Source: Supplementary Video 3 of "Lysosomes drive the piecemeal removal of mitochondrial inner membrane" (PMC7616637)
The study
The authors use super-resolution microscopy of cultured cells, mainly immortalised mouse embryonic fibroblasts, to follow the different compartments of mitochondria (outer membrane, inner membrane, matrix) and their relation to lysosomes.

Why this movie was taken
It is part of the live-cell imaging of mitochondria together with lysosomes; no drug treatment or knockdown is mentioned for it. Mito-BFP (blue) marks the mitochondrial matrix, MitoTracker CMXRos (called magenta in the paper; looks red here, magenta where it overlaps blue) labels the inner mitochondrial membrane, and fluorescent dextran, loaded overnight and chased for 3-5 h, marks lysosomes (green). Left: merged channels. Right: the same field as one channel in an intensity colour scale (dark/purple low, white high), probably MitoTracker, but no label says so. Airyscan confocal, one image every 5 s. No clock or scale bar is visible in the two frames seen. The cell line is not stated for this movie; probably the mouse fibroblasts.

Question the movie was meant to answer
How do the inner membrane and matrix signals of mitochondria, and the nearby lysosomes, behave relative to one another over time?

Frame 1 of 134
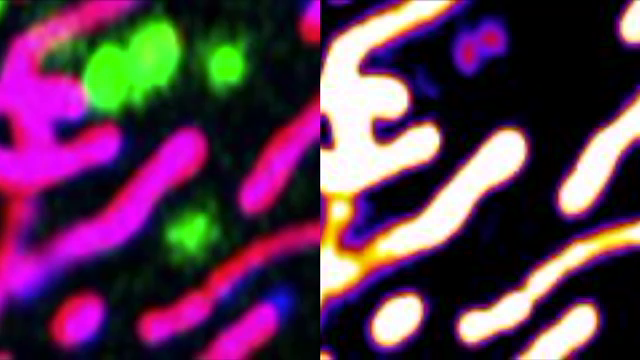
Mitochondria in this stretch of cytoplasm form a mostly tubular network, with one branched mitochondrion, several unbranched rods and a single rounded profile, and lysosomes sit in the gaps between them. Each mitochondrion encloses its matrix, marked by Mito-BFP, within a folded inner membrane that carries the respiratory chain. MitoTracker CMXRos is drawn in by the membrane potential and then largely retained by binding thiols, so strong labelling suggests these mitochondria were energised when stained. Both markers run together along most tubules, though a thin one carries relatively little Mito-BFP; small fringes of matrix signal at the edges may only reflect movement between channels.

Lysosomes, filled with dextran by endocytosis, degrade delivered cargo, including mitochondrial pieces. A short branch of the network lies against one of two large, touching lysosomes, close enough for contact, although proximity does not prove a tether. The other lysosome of the pair already holds two weak foci in the intensity panel. If that panel is MitoTracker, they could be delivered inner membrane, but this lysosome also has a faint, diffuse Mito-BFP signal, about twice that of its neighbours, so matrix cargo is not excluded. The touching lysosome holds only a much fainter patch and the smaller separate one none, which argues against simple dextran bleed-through, although dextran is saturated in all three and trapped free dye remains possible. The time series can test whether inner membrane leaves a mitochondrion and enters a lysosome, and whether matrix goes with it.

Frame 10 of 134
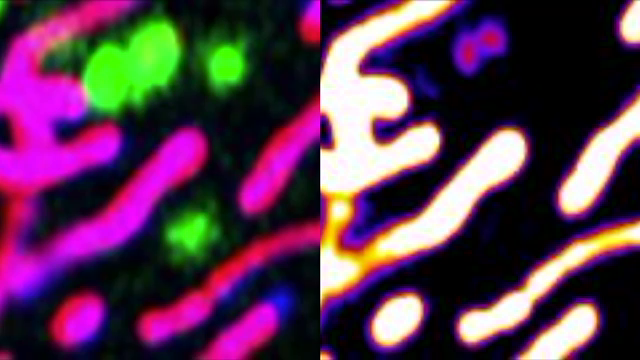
The mitochondria and lysosomes show no change over this interval: no branch grows, divides or buds, the two weak foci stay within their lysosome, and the neighbouring lysosome still abuts the short mitochondrial branch. This is not evidence that the organelles are stable. Lysosomes and mitochondrial tips in living cells normally jostle measurably within 5 s, yet here even the background grain repeats, so these frames show one time point held on display. They therefore say nothing about how long the contact lasts or how quickly lysosomes clear inner membrane.

The held view does show that the much fainter patch in the touching lysosome is confined to part of it, and could be a trace of inner membrane or dye, or slight dextran bleed-through. The marked difference between this lysosome and its partner still argues against bleed-through as the whole explanation for the stronger foci.

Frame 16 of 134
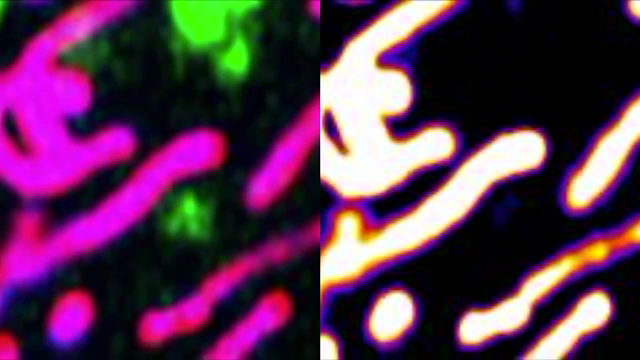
The lysosome pair has left the short mitochondrial branch, and large lysosomes now sit at the edge of the field beside a smaller one that may be the single lysosome seen earlier. Such displacement probably reflects motor-driven transport along microtubules, though the path was not captured. The contact was therefore not a permanent tether. The branch keeps its rounded tip with both markers, and no resolvable piece of inner membrane has left it.

The two foci are no longer seen, but a trace about half as bright remains where a large lysosome is cut by the field edge, so their carrier may lie mostly out of view and this is not evidence of digestion. The rest of the large lysosomes is bright with dextran yet empty in the intensity panel, further weakening bleed-through as an explanation.

The mitochondria mostly keep their arrangement. The bridge between the branched mitochondrion and the long rod below it has dimmed and narrowed, perhaps through constriction, fission or a shift in depth. Matrix-only fringes at the rod tips have largely vanished, supporting movement between channels rather than matrix protrusion.

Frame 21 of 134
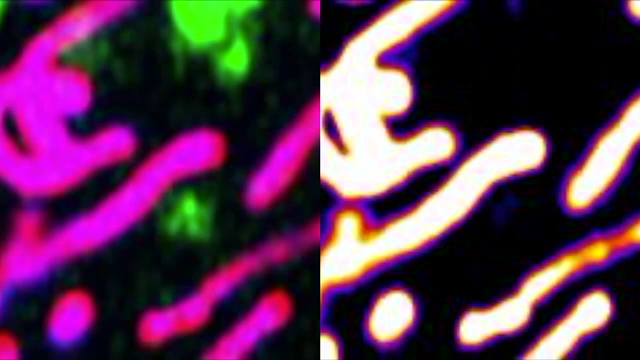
The mitochondria and lysosomes again show no change: tubule outlines, the dimmed bridge below the branched mitochondrion and even the background grain repeat, so this is the same time point held on display. The interval therefore cannot show whether the bridge is dividing or merely out of focus, and successive frames should not be counted as 5 s steps.

The held view does draw attention to the dim, irregular dextran cluster that has stayed beside the long rod since the start. It may be several small lysosomes, or one that is defocused or moved during the scan. It now carries a very weak trace in the intensity panel without obvious Mito-BFP, whereas most of the far brighter lysosomes at the field edge carry none. Bleed-through should scale with dextran, so the trace could be a little inner membrane or dye, although it is close to the noise. The cluster was already here when the two foci lay in another lysosome, so it is not that lysosome. No mitochondrion visibly delivers material to it.

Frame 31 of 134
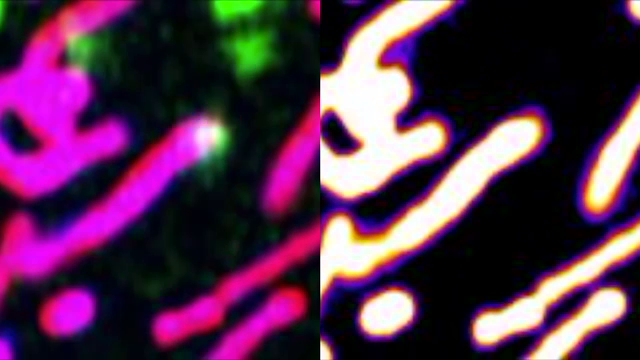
A lysosome now meets the rounded tip of the long mitochondrial rod, where dextran overlaps both mitochondrial markers. It may be the dim cluster that lay beside this rod, since that cluster and its faint trace are gone, but its path was not captured. The overlap could be membrane contact or simply one organelle above the other. The intensity panel is saturated at the tip and shows no separate piece beyond it, so transfer of inner membrane is not shown.

A second dim lysosome, in the crook of the branched mitochondrion, is clearer and carries a stronger weak signal in the intensity panel without obvious Mito-BFP. Inner membrane inside it is possible, but so is blur from the close tubules on either side.

The dimmed bridge now looks like a blunt stub separated from the branched mitochondrion, consistent with fission, although it could cross out of focus. The thin tubule brightens along its dim stretch while remaining poor in Mito-BFP; refocusing is likelier than renewed energisation, because bound CMXRos is largely retained.

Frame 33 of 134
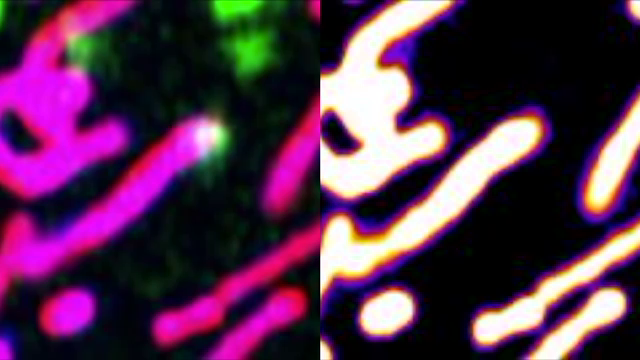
The mitochondria and lysosomes show no change here: the lysosome still overlaps the tip of the long rod, the stub below the branched mitochondrion stays blunt, and even the background grain repeats. This is most likely the same time point held on display, so it cannot show whether the lysosome is tethered to the tip or only passing it.

The held view does show how the two organelles are arranged. The lysosome's dextran overlaps the end of the rod and extends just past it, with a fainter tail to one side, which could be a second small lysosome or movement during the scan. Inner membrane and matrix signals both continue into the overlap, and no clear neck separates the tip from the rod. That fits an intact mitochondrial end touching or lying over a lysosome better than a piece already released, although saturation could hide a small inner-membrane bud.

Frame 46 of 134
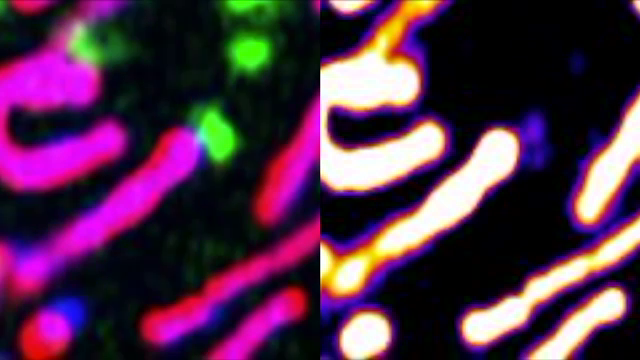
The long rod's tip has drawn back by about half the rod's width, while its lysosome has barely moved and now lies beside it holding a small cluster of weak inner-membrane foci. These foci lack a matching Mito-BFP signal; the matrix fringe at the interface probably reflects movement between channels, since the rounded mitochondrion's matrix is displaced the same way. That displacement also shows that the intensity panel follows MitoTracker, not Mito-BFP.

The foci fit inner membrane entering the lysosome without matrix, but weak MitoTracker still joins them to the tip and no bud or release was captured. They could have arrived earlier and been hidden by the saturated tip, or be free dye. The bright lysosome above carries only a fainter trace, so bleed-through alone is unlikely.

The branched mitochondrion has lost the link closing its small loop, consistent with fission. Its tubule toward the field edge has dimmed in both markers, so part of the network has shifted in depth, though the body beside the lost link stays bright. The stub on the long rod has also gone. The rod thins near its other end but stays connected. The separate trace beside the branched mitochondrion's lysosome is gone, favouring blur from close tubules there.

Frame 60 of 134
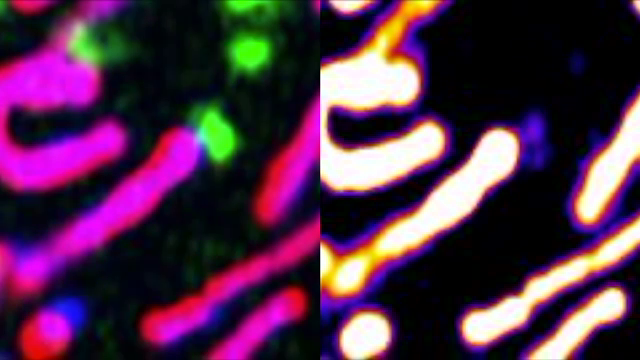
The mitochondria and lysosomes show no change over this interval. The foci keep the same pattern, the long rod keeps its thin stretch, and even the background grain repeats, so this is one time point held on display. It cannot show whether the lysosome is retaining, digesting or still receiving inner membrane.

The held view does show that the weak MitoTracker foci lie mostly within the lysosome's dextran outline, just beyond the rod's tip. That fits inner membrane already inside the lysosome, though material pressed against its surface would look the same at this resolution. A faint MitoTracker bump also sits beside the neighbouring rod with no clear dextran, so not every weak signal marks lysosomal cargo.

The lysosome still abuts the tip, so the two organelles no longer overlap but have not separated.

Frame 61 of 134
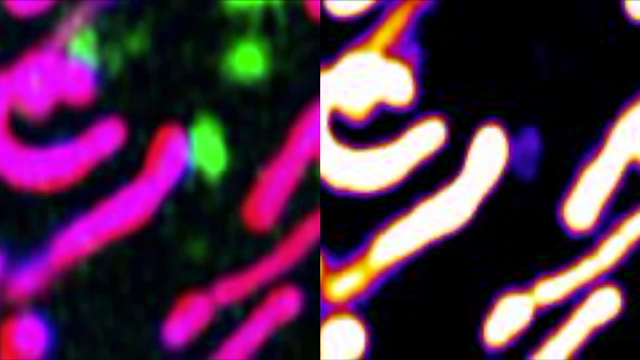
The lysosome at the long rod's tip keeps its inner-membrane signal as both organelles shift. The MitoTracker trace is now one elongated, slightly uneven patch that follows the lysosome's shape, leaves one end nearly empty, and has moved with its dextran, which favours cargo inside or firmly attached over material left on the rod. Weak MitoTracker still runs between patch and rod at the middle of the contact. Mito-BFP shows only at the interface. The foci may have merged, spread or turned within the lumen; whether digestion has begun cannot be told. The bright lysosome above has lost nearly all its trace, so bleed-through remains a poor explanation.

The thin, Mito-BFP-poor mitochondrion has pinched near its end. Its earlier slight waist is now a narrow neck leaving a rounded terminal segment with both markers. In other work, ER and Drp1 drive such constrictions, but neither is labelled here, and signal still bridges the neck, so fission is not shown. No lysosome sits at this neck.

The branched mitochondrion bulges into its open loop with both markers, probably remodelling of the whole tubule rather than an inner-membrane bud.

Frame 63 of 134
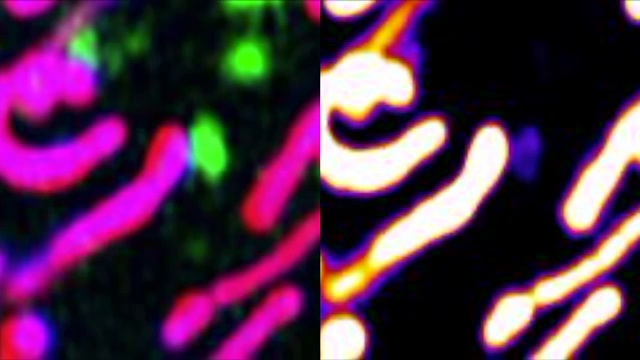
The mitochondria and lysosomes show no change here. The narrow neck on the thin mitochondrion, the lysosome beside the long rod's tip and even the background grain repeat, so this is the same time point held on display. It cannot show whether the neck goes on to divide or whether the lysosome is digesting its cargo.

The held view does show that the brighter part of the lysosome's MitoTracker patch lies toward the side away from the rod. Blur from the saturated tip should instead be strongest against the mitochondrion, so this favours inner membrane or dye held in or on the lysosome. Toward the rod the patch narrows to a weak bridge at the middle of the contact, with darker gaps on either side. This could be a thin inner-membrane connection, but two blurred objects touching at one point would look alike, so the view does not show how the material got there.

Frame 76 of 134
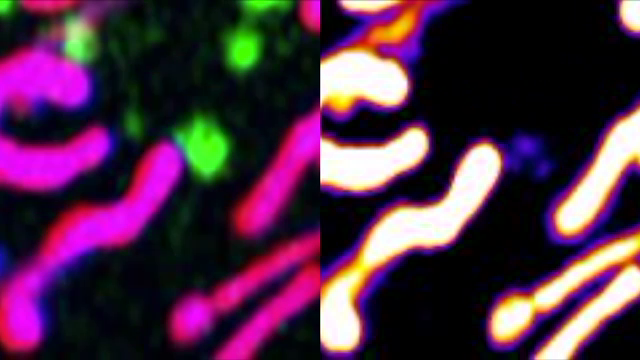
The lysosome at the long rod's tip still holds inner-membrane signal, now as three weak MitoTracker foci. It has become rounder, so the earlier patch was probably these pieces blurred or turned, not digested or permanently merged. Mito-BFP remains confined to the interface, and the bright lysosome above lacks foci, which favours discrete membrane cargo over bleed-through. One focus still meets the rod's edge, leaving it unclear whether that piece has detached.

The long rod has bent, and its thin end now runs into a rounded body where the separate round mitochondrion lay, with both markers much stronger across the junction. This could be fusion or the two lying end to end; both already carried Mito-BFP, so matrix mixing cannot be tested. The thin mitochondrion's neck has outlasted this interval without dividing, so it is not a rapidly completed fission.

The branched mitochondrion's bulge has been replaced by a dimmer projection into the open loop. Its Mito-BFP is as expected for its weak MitoTracker, so it is probably a tapering or defocused part of the whole mitochondrion, not inner membrane alone, and no lysosome touches it. The arc that joined the branched mitochondrion to its lower arm is no longer in view; it may have moved past the field edge or divided.

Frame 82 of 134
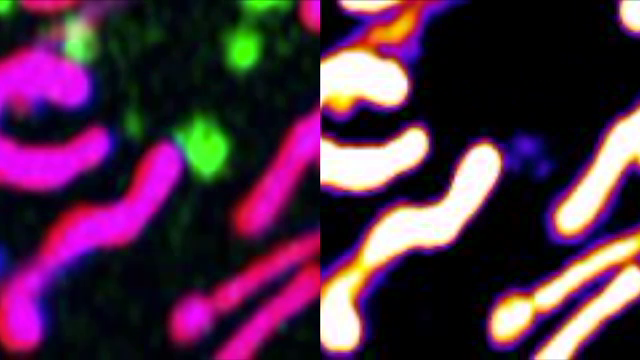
The mitochondria and lysosomes show no change over this interval. The three MitoTracker foci, the long rod's junction with the rounded body, the thin mitochondrion's neck and even the background grain all repeat, so this is probably one time point held on display. It cannot show whether the lysosome is digesting its cargo, or whether the junction is fusing and the neck dividing.

The held view does show that the three foci are not equally good evidence of lysosomal cargo. The strongest lies well within the dextran outline, as expected for inner membrane inside the lysosome, whereas the outermost sits near its far rim and could be on the surface, given the shift between channels. At the junction, dimmer MitoTracker and Mito-BFP signals both run through without a gap. That fits a continuous narrow tubule, but two tips closer than the resolution limit would look the same.

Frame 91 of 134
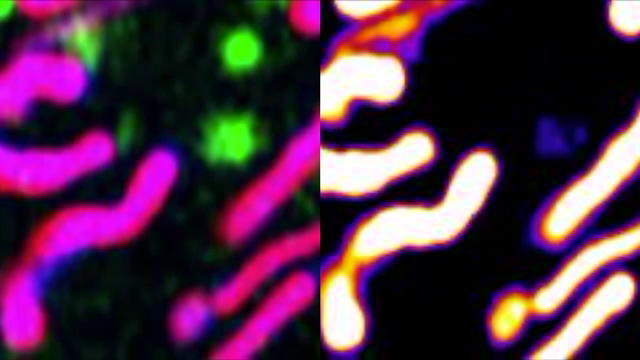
The lysosome has separated from the long rod's tip and taken its inner-membrane signal with it. A gap free of MitoTracker and dextran now lies between them, so the material is no longer joined to this rod by any resolvable bridge, which the earlier contact left open. The signal is weaker, a patch and a small focus with no obvious Mito-BFP, which fits inner membrane held without matrix, although trapped dye or matrix protein quenched or degraded in the lysosome would look similar. It lies toward the lysosome's far side, perhaps because the lysosome moved between channels, so surface attachment is not excluded. The weakening could be digestion, rotation or defocus. The nearby bright lysosome again lacks a trace.

The thin mitochondrion's end segment has dimmed, but MitoTracker still crosses its neck, so division is not shown. The long rod and rounded body stay joined as they shift, favouring a continuous tubule over a chance meeting of two tips. The branched mitochondrion again extends into its open loop with both markers strong, so its dim projection was part of the whole mitochondrion, not an inner-membrane bud.

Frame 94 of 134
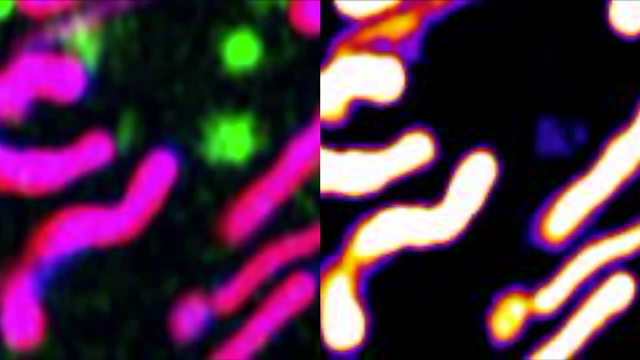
The mitochondria and lysosomes show no change over this interval: the lysosome stays apart from the long rod's tip, the thin mitochondrion keeps its neck, and even the background grain repeats. This is probably the same time point held on display, so it cannot show whether the lysosome is digesting its cargo or whether the neck is dividing.

The held view does show that the two parts of the lysosome's MitoTracker signal differ as evidence. The broader patch lies mostly within the dextran outline, as expected for inner membrane in the lumen. The small focus sits at the far rim, between the lysosome and the neighbouring rod, with a dark gap before that rod. It could be cargo near the limiting membrane, material on the surface, or a piece just outside, so it is weaker evidence. Because the lysosome now lies between two rods and no release was captured, the long rod remains only the likeliest source.

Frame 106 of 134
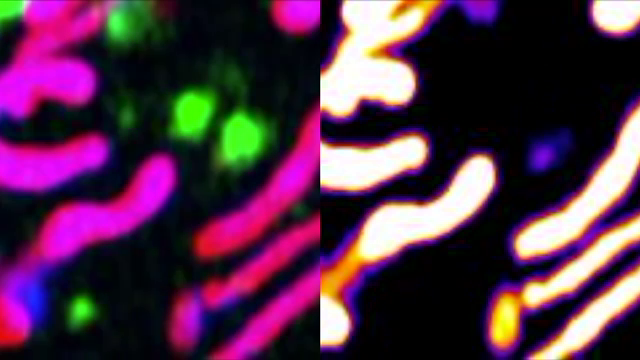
The lysosome that left the long rod probably still carries its inner-membrane signal, now concentrated into one brighter MitoTracker focus with a fainter extension. I identify it by that trace, because a second bright lysosome has moved close beside it and lacks any. A small dextran-filled lysosome newly seen near the rod's other end also lacks a trace, so dextran bleed-through remains a poor explanation. The brightening means the earlier weakening was not simply steady digestion; rotation, cargo clumping or focus could explain it. The focus straddles the lysosome's rim on the side facing the long rod, across a clear gap, while the fainter part lies inside the dextran outline, so surface attachment remains possible.

The branched mitochondrion's dimmed tubule is bright again, as expected if it returned to focus, yet the link lost from its loop is still absent, which strengthens the case that this link really broke.

The thin mitochondrion's end segment has swung at its neck but still meets the tubule through weak signal, so fission remains unproven. The rounded body has shifted along with a longer, dimmer bridge, consistent with a stretched tubule; its strongly offset matrix probably reflects movement between channels, not matrix release.

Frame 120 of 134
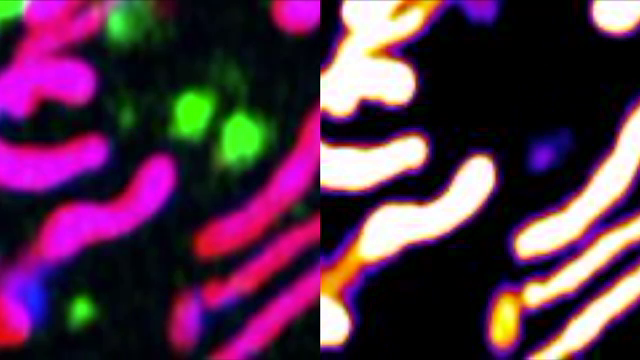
The mitochondria and lysosomes show no change over this interval: the MitoTracker focus on the lysosome, the thin mitochondrion's neck, the long rod's bridge to the rounded body and even the background grain all repeat. This is probably one time point held on display, so it cannot show whether the lysosome is retaining or digesting inner membrane, or whether the neck divides.

The held view does add two cautions. A weak MitoTracker patch, at least as strong as the focus, sits beside the dim lysosome near the branched mitochondrion, but mostly outside its dextran; it is probably part of a defocused mitochondrion, so weak signal near a lysosome need not be cargo. The rod nearest the thin mitochondrion has a Mito-BFP-poor tip, which could suggest inner membrane without matrix. However, matrix signal is displaced in the same direction in the thin mitochondrion's end segment, so movement between channels is likelier.

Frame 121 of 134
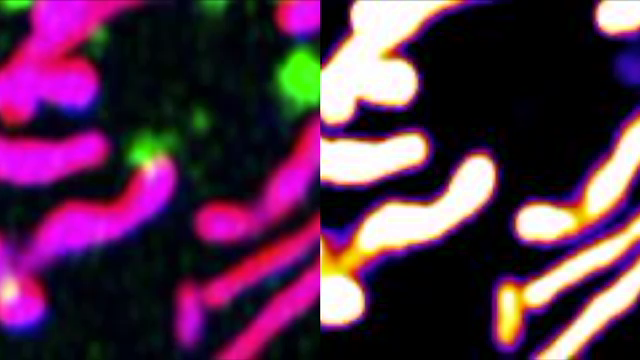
The rod to the other side of the lysosome pair has constricted near its end, leaving a rounded terminal segment joined by a thinner neck. Dimmer MitoTracker and Mito-BFP still cross the neck, so both inner membrane and matrix probably remain continuous and fission is not shown. The segment clearly contains Mito-BFP, supporting the earlier view that its matrix-poor tip reflected movement between channels. No lysosome sits at the neck, so this looks like remodelling of the whole mitochondrion rather than delivery of inner membrane.

The lysosome pair has dispersed. One bright lysosome at the field edge carries a weak MitoTracker patch within its dextran, without obvious Mito-BFP. It may be the cargo carrier, with retained inner membrane or dye, but its path was not captured.

Dimmer dextran now overlaps the long rod's tip and the rounded body; neither contact shows a separate inner-membrane piece. The thin mitochondrion's end segment still meets its tubule.

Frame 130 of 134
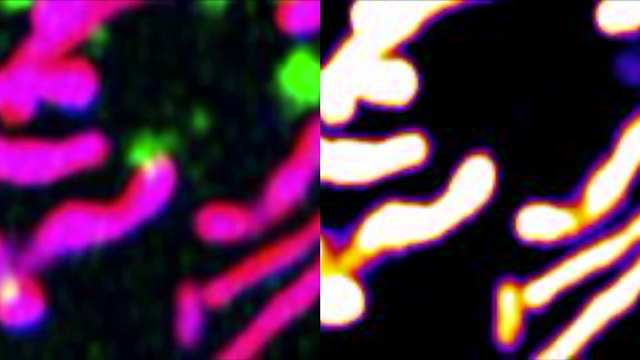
The mitochondria and lysosomes show no change over this interval: the constricted rod, the lysosome at the long rod's tip and even the background grain repeat, so this is one time point held on display. It cannot show whether the neck divides or whether a lysosome takes up or digests inner membrane.

The held view does help compare the lysosomes. The dextran extending beyond the long rod's tip has no resolvable MitoTracker signal, so this contact shows no inner membrane delivered. The bright lysosome at the field edge holds a smooth, weak patch rather than the earlier compact focus. That fits spread or defocused cargo. The patch fills only the side toward the field edge, while the other side is nearly empty although its dextran also saturates, so simple bleed-through is unlikely here too.

The thin mitochondrion's rounded tip meets its end segment's side across a dimmer boundary, so the segment could be a divided piece still touching rather than attached.

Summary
Mitochondria enclose a matrix (Mito-BFP) within an inner membrane (MitoTracker) and remodel continually, while lysosomes (dextran) move among them and degrade cargo. Every image is held for about 15 frames, so the movie contains nine time points spanning 40 s at 5 s each. At the start, one lysosome already held two MitoTracker foci; by frame 16 (5 s) its pair had left the mitochondrial branch. A lysosome overlapped the long rod's tip at frame 31 (10 s). By frame 46 (15 s) the tip had drawn back, and a lysosome, probably the same one, lay beside it with weak MitoTracker foci; it kept that signal, in contact with the rod, through frames 61-76 (20-25 s). By frame 91 (30 s) it had separated, still carrying signal, and from frame 106 its identity is less certain. Meanwhile the branched mitochondrion lost its loop link, the long rod joined or met a rounded body, and two mitochondria developed necks near their ends (frames 61 and 121).

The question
The movie answers it partly. Along mitochondria, inner membrane and matrix mostly run and move together, and the matrix-only fringes are best explained by movement between channels. Away from mitochondria they differ: some lysosomes carry weak MitoTracker without obvious Mito-BFP (frames 46-76 and 91-121). The lysosome with foci at frame 1 is a less clean case, because it also has a faint, diffuse Mito-BFP signal. The clearest sequence is contact at the long rod's tip (31), signal in or on the lysosome beside it, still bridged to the rod by weak MitoTracker (46-76), then separation across a clear gap (91-94). This fits lysosomal uptake of inner membrane without matrix. However, no bud, release or engulfment was captured, the bridge could be blur between touching organelles, and trapped dye, surface attachment or Mito-BFP lost in the lysosome remain possible.

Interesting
First, two neighbouring mitochondria formed small, necked end segments (frames 61-130). One neck lasted at least 20 s (frames 61-121) and weakened over most of that time, and its segment dimmed before ending crosswise to the tubule. This could be slow peripheral fission, which other work links to disposal of damaged material (PMC13144372), though no lysosome sat at either neck. I am confident of the constrictions, not of division. The loop link lost at frame 46 is a stronger case for breakage: it stayed absent to the end, even after a dimmed neighbouring tubule brightened again. Test: Drp1 and ER labels, a potential-sensitive dye, fast 3D imaging.

Second, bright lysosomes differed sharply in MitoTracker. Dextran is saturated on display, so they cannot be matched exactly, but lysosomes with similar saturated areas differed, and the traces do not follow dextran. Perhaps only some receive inner membrane, or they sit at different stages of digestion. The difference is fairly certain; its cause is not. Test: an acid-resistant tagged inner-membrane protein, with acidity and protease reporters.

Third, dextran overlapped the long rod's tip at frames 31 and 121, with no separate MitoTracker piece visible on the second occasion. Tips may be favoured contact sites that do not always deliver cargo; with so few events, this is tentative. Test: contact mapping against randomised lysosome positions, plus correlative electron microscopy.

